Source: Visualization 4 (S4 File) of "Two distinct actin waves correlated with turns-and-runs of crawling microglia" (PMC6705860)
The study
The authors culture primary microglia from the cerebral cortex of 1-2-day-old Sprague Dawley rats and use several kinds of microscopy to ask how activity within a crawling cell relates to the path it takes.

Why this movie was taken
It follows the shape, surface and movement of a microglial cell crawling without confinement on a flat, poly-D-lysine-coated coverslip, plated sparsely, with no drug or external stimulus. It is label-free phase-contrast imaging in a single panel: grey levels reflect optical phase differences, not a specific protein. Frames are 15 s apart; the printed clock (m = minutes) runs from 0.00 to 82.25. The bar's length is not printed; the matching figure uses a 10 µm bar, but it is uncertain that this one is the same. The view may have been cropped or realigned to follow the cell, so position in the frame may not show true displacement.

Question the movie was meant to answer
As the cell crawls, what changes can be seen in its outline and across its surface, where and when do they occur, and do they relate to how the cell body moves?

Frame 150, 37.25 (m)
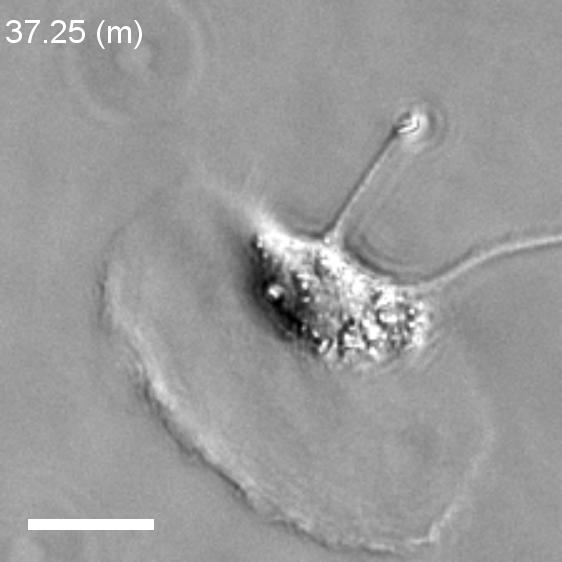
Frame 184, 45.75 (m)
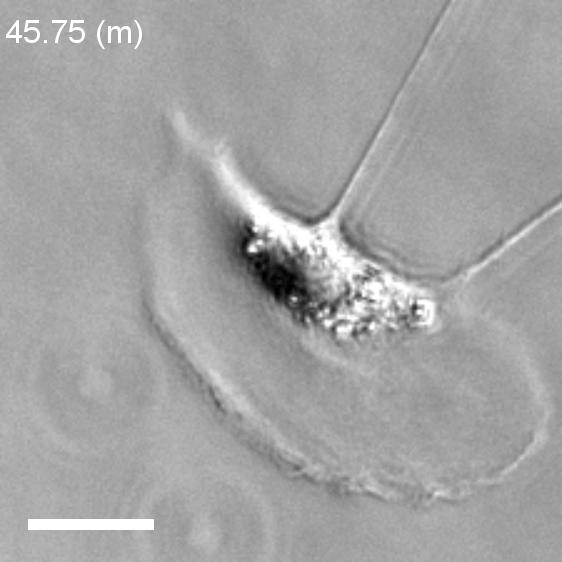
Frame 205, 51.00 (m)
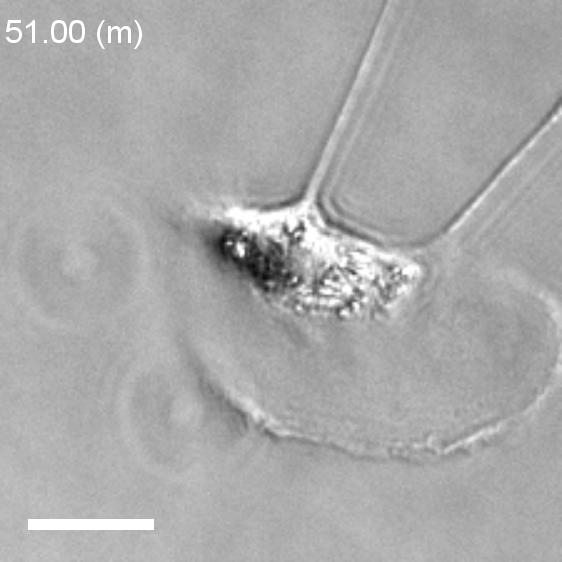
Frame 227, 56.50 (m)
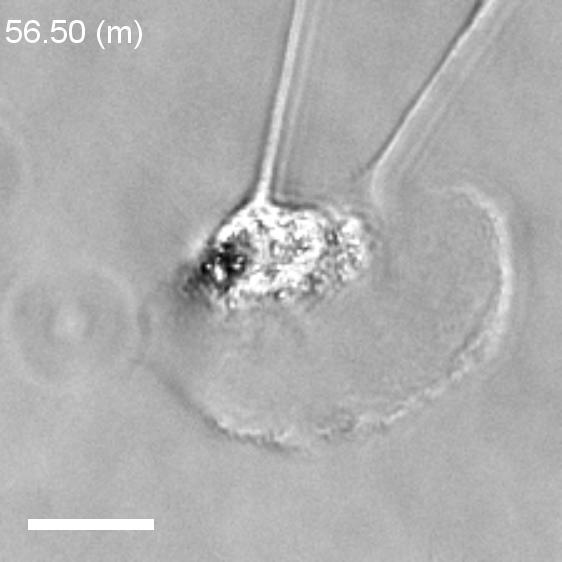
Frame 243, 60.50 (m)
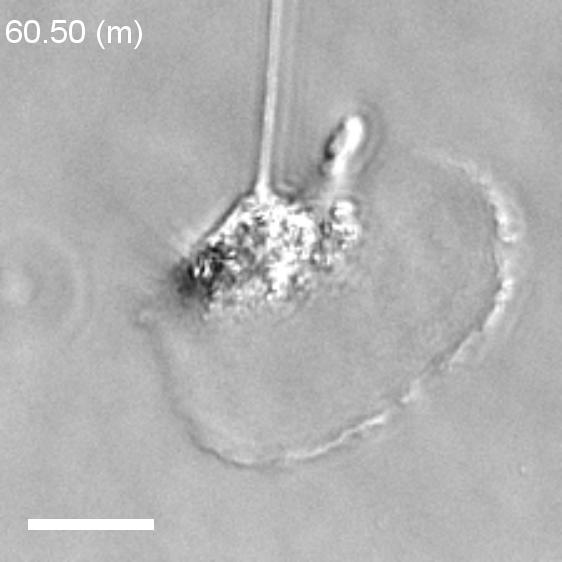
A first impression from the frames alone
The largest turn fits the period when an off-axis rear process is taut: slack and straight, then taut and turning, then released and straight. Seen in the frames: the outer process is curved, as if slack, around frames 142-160 while the path is nearly straight. It is straight again by about 43 min. The path swings about 90 degrees toward the side that carries it from about 46 to 58 min. It detaches at about 59 min, and the path then stays nearly straight although the other strand remains. Inference: a taut strand attached off the midline acts as a one-sided brake, so the free flank advances more and the cell swings around the held side. The notes looked for a lurch at each release; a strand could steer without producing one. Counter-evidence: the process also looks straight from about 21 to 32 min while the path is straight, and the far arm lets go at 46.50, so this is one correlation in one cell.

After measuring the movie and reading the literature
Steering by a taut rear strand not supported
One crawling microglial cell turned about 80 degrees toward a straight strand holding its rear, but straight off-centre strands were also present during straight crawling and the turn was already fading before the strand let go, so the movie does not show that the strand steers the cell.

What matters first: the causal test was not possible. Nothing was cut, no force was measured, and the sequence was seen once in one cell. The tests that could be run mostly came out against steering by the strand, and no rival is established either.

The cell crawls with a fan-shaped front and drags thin strands stuck to the glass. I recovered its true motion from the background; the strand-tip bead and rings then stay fixed. The description mostly holds. The outer strand is bowed at 33-40 min while the path bends slowly, straight from about 40 min, and the cell turns about 75-90 degrees toward it between 46 and 60 min. It detaches at about 59 min and the path is then straight. But a turn of similar size occurs at 5-24 min, and tautness is inferred from shape with the far end out of view.

Against the tether: fast turning starts 6 min after straightening and has slowed from 8.0 to 2.6 degrees per minute before release. Three of five straight-strand intervals lack a fast turn: 24-31, 40.5-46 and 62-80 min, the last a fair test only from about 67 min, when the remaining strand's pull passes clear of the body centre. In S1, one large straight-strand turn is toward the strand and one away, the latter at very low speed and with side judged by eye.

For the tether: both large turns here are toward the held side with a straight strand; the strand's line of pull lies farthest from the body centre, about 100 px, as turning begins; its free end shortens fast on release; and heading falls back slightly afterwards. Body rotation itself could also produce that geometry. I put the tether as main cause at about 15%.

A front-led turn fits this turn somewhat better: leading-edge activity rotates 47 degrees over 38-46 min against 18 for the body, and stops by about 52 min. Yet it started behind the body and was only 8 degrees ahead at 46 min, it does not lead in the first turn, and front offsets at other times bring no turn. Loss of the far-flank horn at 46.5-50.3 min is a second candidate.

The source paper ties turns to biased ruffles and does not analyse strands. An earlier microglia study reports no noticeable correlation between tail shape and direction. What remains is a correlation in one turn of one cell; cutting a strand mid-turn would decide it.

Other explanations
(a) One-sided tether brake as main cause (about 15%). FOR: 2 of 2 large turns in this movie are toward the held side with a straight strand. The turning arm of the strand about the body rises from 18 px (39 min) to 91-106 px (46-49 min) and falls to 44 px (56 min). Strand lines converge within 1-2 px over short windows. The free tip shortens fast after release, suggesting tension. Body heading drops slightly after release, 338 to 327 at 60-64 min. AGAINST: 3 of 5 straight-strand intervals lack a fast turn: 24-31 min (outer, 47 deg off axis, heading drifts away at -2.6 deg/min), 40.5-46 min (2.6 deg/min) and 62-80 min (middle strand, sag 1-2.5%, 41-56 deg off axis). The last is a fair test only from about 67 min, when its arm is +24 to +57 px; at 59-65 min the arm is near zero. The turn fades before release; the convergence point drifts instead of staying one anchor. In S1 one turn is away from the strand, at very low speed.
(b) Far-flank release (about 20%, alone or with the front). FOR: the far horn is lost at 46.5-50.3 min (frames 187-202), as fast turning begins. AGAINST: the front rotated earlier; in the first turn the horn collapses near the end, about 21-23 min.
(c) Centroid artefact from horn growth and retraction: shifts the apparent onset by minutes but cannot produce the turn (<3%). The rest is a mixture or unknown.

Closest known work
PMC3110194 (opened at passages; same lab's microglia zigzag study): says tail-like rear projections' 'shapes do not show any noticeable correlation with the moving speed or direction of the cells', and that front dynamics is believed key in microglia, unlike keratocytes whose left/right trailing edges oscillate. Nearest statement, and against the proposed reading; it gives no strand angle, arm or release timing. PMC6705860 (opened, source): turns follow the side of active ruffles; strands not analysed. PMC3086868 and PMC6396918 (not opened, abstracts only): keratocyte adhesion and shape; traction asymmetry before turning. Five searches on tethers, retraction fibres, rear asymmetry and turning gave no direct match. Left as new: only the strand geometry and timing of one turn in one cell.

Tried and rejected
Full-resolution registration gave no output; redone at half size. Ridge call failed; replaced by Gaussian derivatives. Sag of 7-10% at 18-23 min rejected as a tracing error. A lurch at strand release could not be judged: frame-scale velocity is too noisy, with an illumination step at frame 243-244. A single fixed anchor from strand lines was not found. A first version of front direction was contaminated by the retracting tip near 59 min, so a sector-limited median was used. My earlier wording that the front moves 'well ahead' of the body was too strong and is withdrawn.

